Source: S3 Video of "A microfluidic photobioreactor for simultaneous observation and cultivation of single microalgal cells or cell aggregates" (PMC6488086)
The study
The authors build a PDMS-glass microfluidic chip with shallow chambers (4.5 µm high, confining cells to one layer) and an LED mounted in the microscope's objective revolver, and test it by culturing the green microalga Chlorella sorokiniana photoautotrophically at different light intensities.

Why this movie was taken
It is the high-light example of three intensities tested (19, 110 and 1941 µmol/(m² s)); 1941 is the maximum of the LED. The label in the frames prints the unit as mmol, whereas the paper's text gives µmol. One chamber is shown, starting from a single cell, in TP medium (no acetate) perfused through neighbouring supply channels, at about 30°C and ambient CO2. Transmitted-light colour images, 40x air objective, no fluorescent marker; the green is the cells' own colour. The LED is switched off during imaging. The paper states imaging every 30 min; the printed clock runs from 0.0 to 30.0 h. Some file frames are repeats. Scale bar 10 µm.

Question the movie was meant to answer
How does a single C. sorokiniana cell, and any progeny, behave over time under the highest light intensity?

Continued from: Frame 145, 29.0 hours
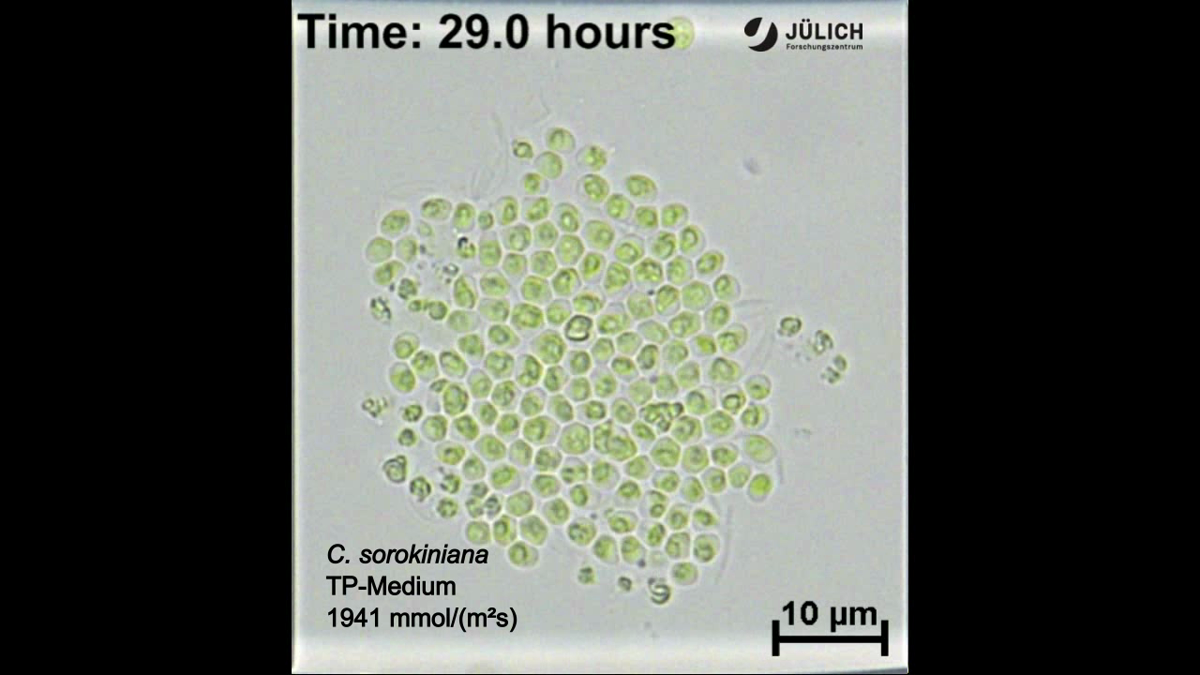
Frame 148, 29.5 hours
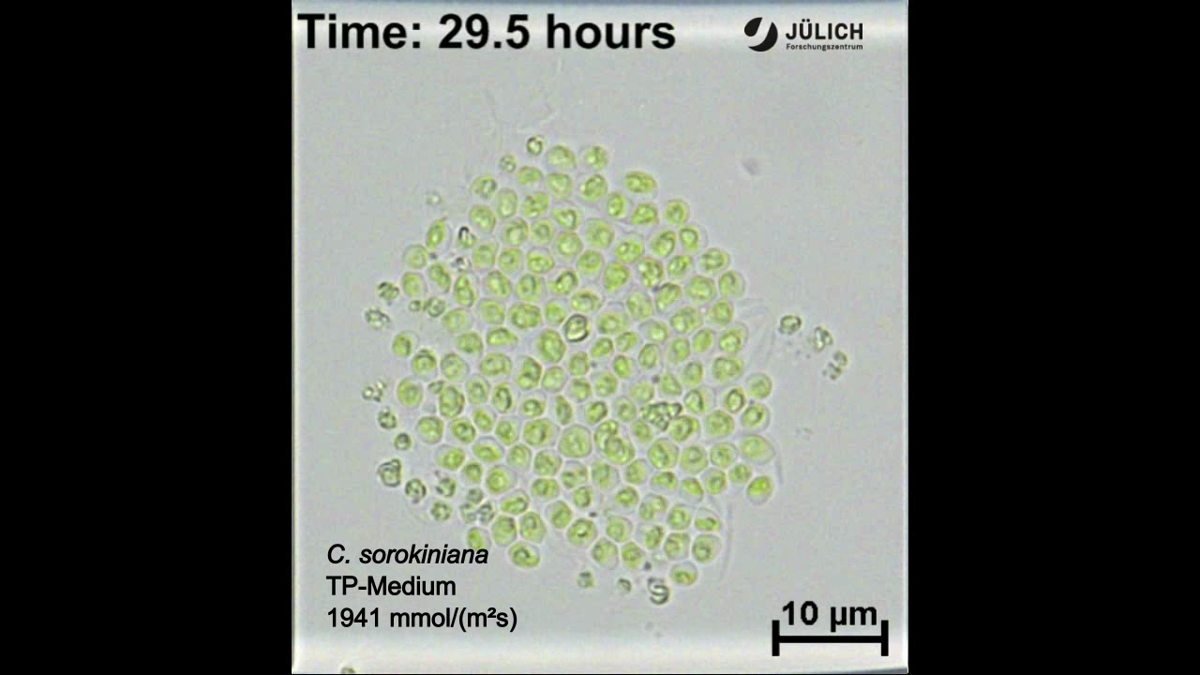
The third generation keeps growing slowly in early G1 while the colony packs into a more continuous, rounded layer. Its normal-looking cells are green and close to 2.7 µm across, and the interior expands by about another 4 percent in area in half an hour, with no sign of division. The change is too small to see cell by cell, but it continues the previous step, so this generation is not arrested. Many cells show a central ring or spot, probably the pyrenoid, but slightly changed focus prevents reading it as new starch.

The loose upper arc moves inward by several micrometres and the top cells settle toward the mass, closing the gaps left by hatching, so the colony's outline shrinks even as its interior grows. The detached group stays put and some small rim bodies shift outward, so uniform flow alone cannot explain this. Adhesion or tethering by shed walls, perhaps helped by local flow, is plausible.

The small granular bodies, the unseparated clump and the thick-outlined inner cell show no recovery. They probably represent failed or dying daughters, but without a viability stain that stays uncertain.

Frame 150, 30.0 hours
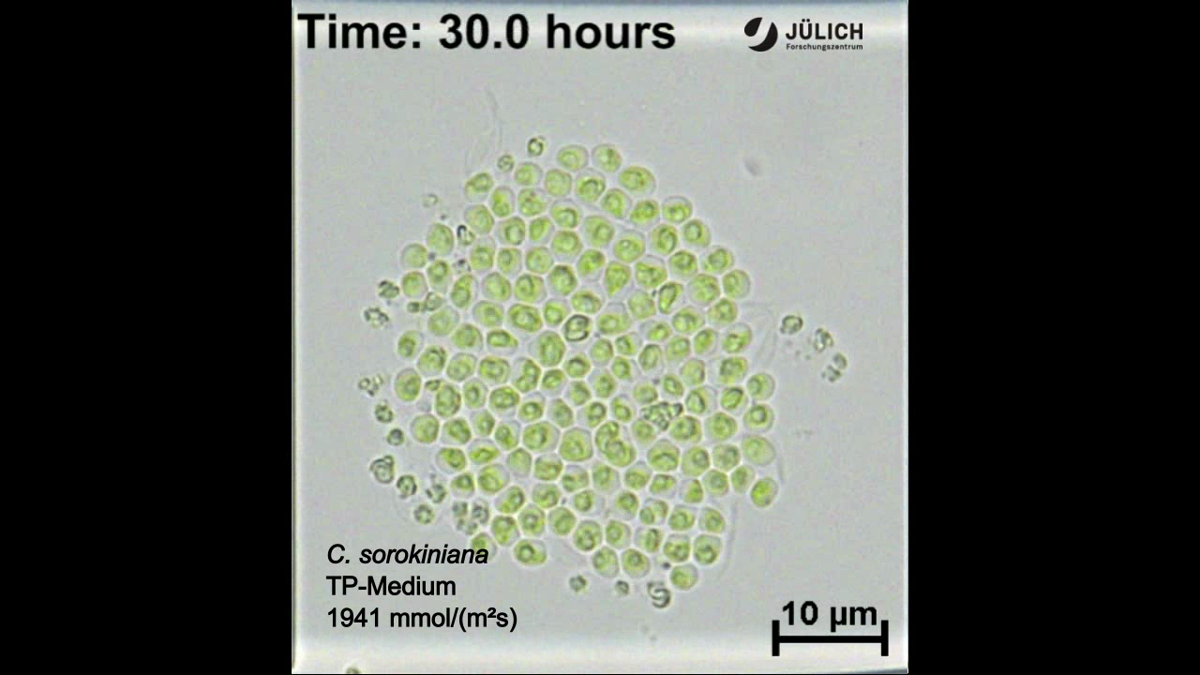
The third generation continues its slow G1 growth under full light. Normal-looking cells reach roughly 2.7 to 3.0 µm, and the interior expands by about 4 percent in area once more, making about 13 percent since 28.5 hours, or near 1.2 times the volume if cells grow evenly in all directions. Small bodies along the lower rim are displaced outward slightly. Pressure from enlarging cells fits this, unlike the earlier inward movement of the loose arc, though packing still rearranges. Walls meet as a nearly continuous polygonal layer, and a ring, probably the pyrenoid, shows in many cells, though focus may sharpen both.

The granular rim bodies, clump and thick-outlined cell neither enlarge nor recover, and the detached group has grown steadily less green while normal cells keep theirs, which strengthens the case for failed or dying daughters.

Overall, the brightest light supported two full rounds of growth and multiple fission, 14.5 hours and then 12 to 14 hours long, leaving mostly green progeny. Whether it caused the defective minority, or whether this generation will divide, remains unresolved.

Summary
*Chlorella sorokiniana* turns light and CO2 into biomass during a long G1, then divides several times inside the mother wall. From 0 to 12 hours the founder grew from about 2.7 to 7.0 µm, roughly 11 to 17 times its volume depending on how far the chamber flattened it. By 11.0 hours its chloroplast had split into two and by 11.5 hours into four, and between 14.0 and 14.5 hours it released 16 green autospores. These grew in a single layer to about 5 µm on average by 23.5 hours. All 16 entered multiple fission between 23.5 and 26.0 hours, split their chloroplasts in rapid rounds with little widening, and hatched between 26.5 and 28.5 hours. About 150 third-generation cells remained in view, fewer than the 256 possible, because some were lost and smaller mothers probably made fewer daughters. By 30.0 hours most were green, packed and growing slowly in early G1, the interior having expanded by about 13 percent in area since 28.5 hours, while a minority looked granular and abnormal.

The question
Under the highest light, a single cell grew, divided and left progeny that did the same: one cell gave 16 by 14.5 hours, and all 16 had hatched by 28.5 hours. The 0.0, 19.5, 25.0 and 27.5 hour frames show growth, persistent green, partitioning and release. The study's companion films give the comparison: one cell released four daughters by 29.5 hours at 19 µmol/(m² s) and eight by 20.5 hours at 110, so these examples show faster growth and more daughters as light rises, with no net inhibition at 1941. In *Parachlorella kessleri*, too, daughter number rises with light (PMC8232753). The movie answers only partly whether the light is harmful. Bleaching and arrest were absent from the first two generations, but abnormal cells accompany the third from 27.5 hours, and that generation's division was not filmed. One lineage per intensity cannot show whether growth is already saturated or mildly inhibited.

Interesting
First, abnormal bodies appeared at the second hatching but not obviously after the first, nor after the single hatchings filmed at lower light. They number about 20 by 28.5 hours, and a detached group of them then loses green. They could be daughters lacking a nucleus or organelles, hatching damage, or light injury. I am confident they are abnormal, but not of the cause, since no second hatching was filmed at lower light. Viability and DNA stains, compared across light intensities, would help separate these.

Second, size did not set division timing. Sisters split first at about 4.5 to over 6 µm, within 2 to 2.5 hours, and a large rim cell split last. A timer started at birth or at commitment, with size affecting daughter number, is plausible. I am fairly sure of the pattern, but only 16 cells support it. Tracking more lineages and shifting them to darkness at set ages would locate commitment.

Third, the chloroplast often drew back to leave a clear crescent before splitting, by about 1.5 hours in the founder and from one to about three hours in daughters where it was clear. A clear zone also preceded splitting at 110 µmol/(m² s), so it is not peculiar to intense light. This may be nuclear or cytoplasmic repositioning, or simply rotation. I am moderately sure. Nuclear and plastid markers imaged every few minutes would test it.

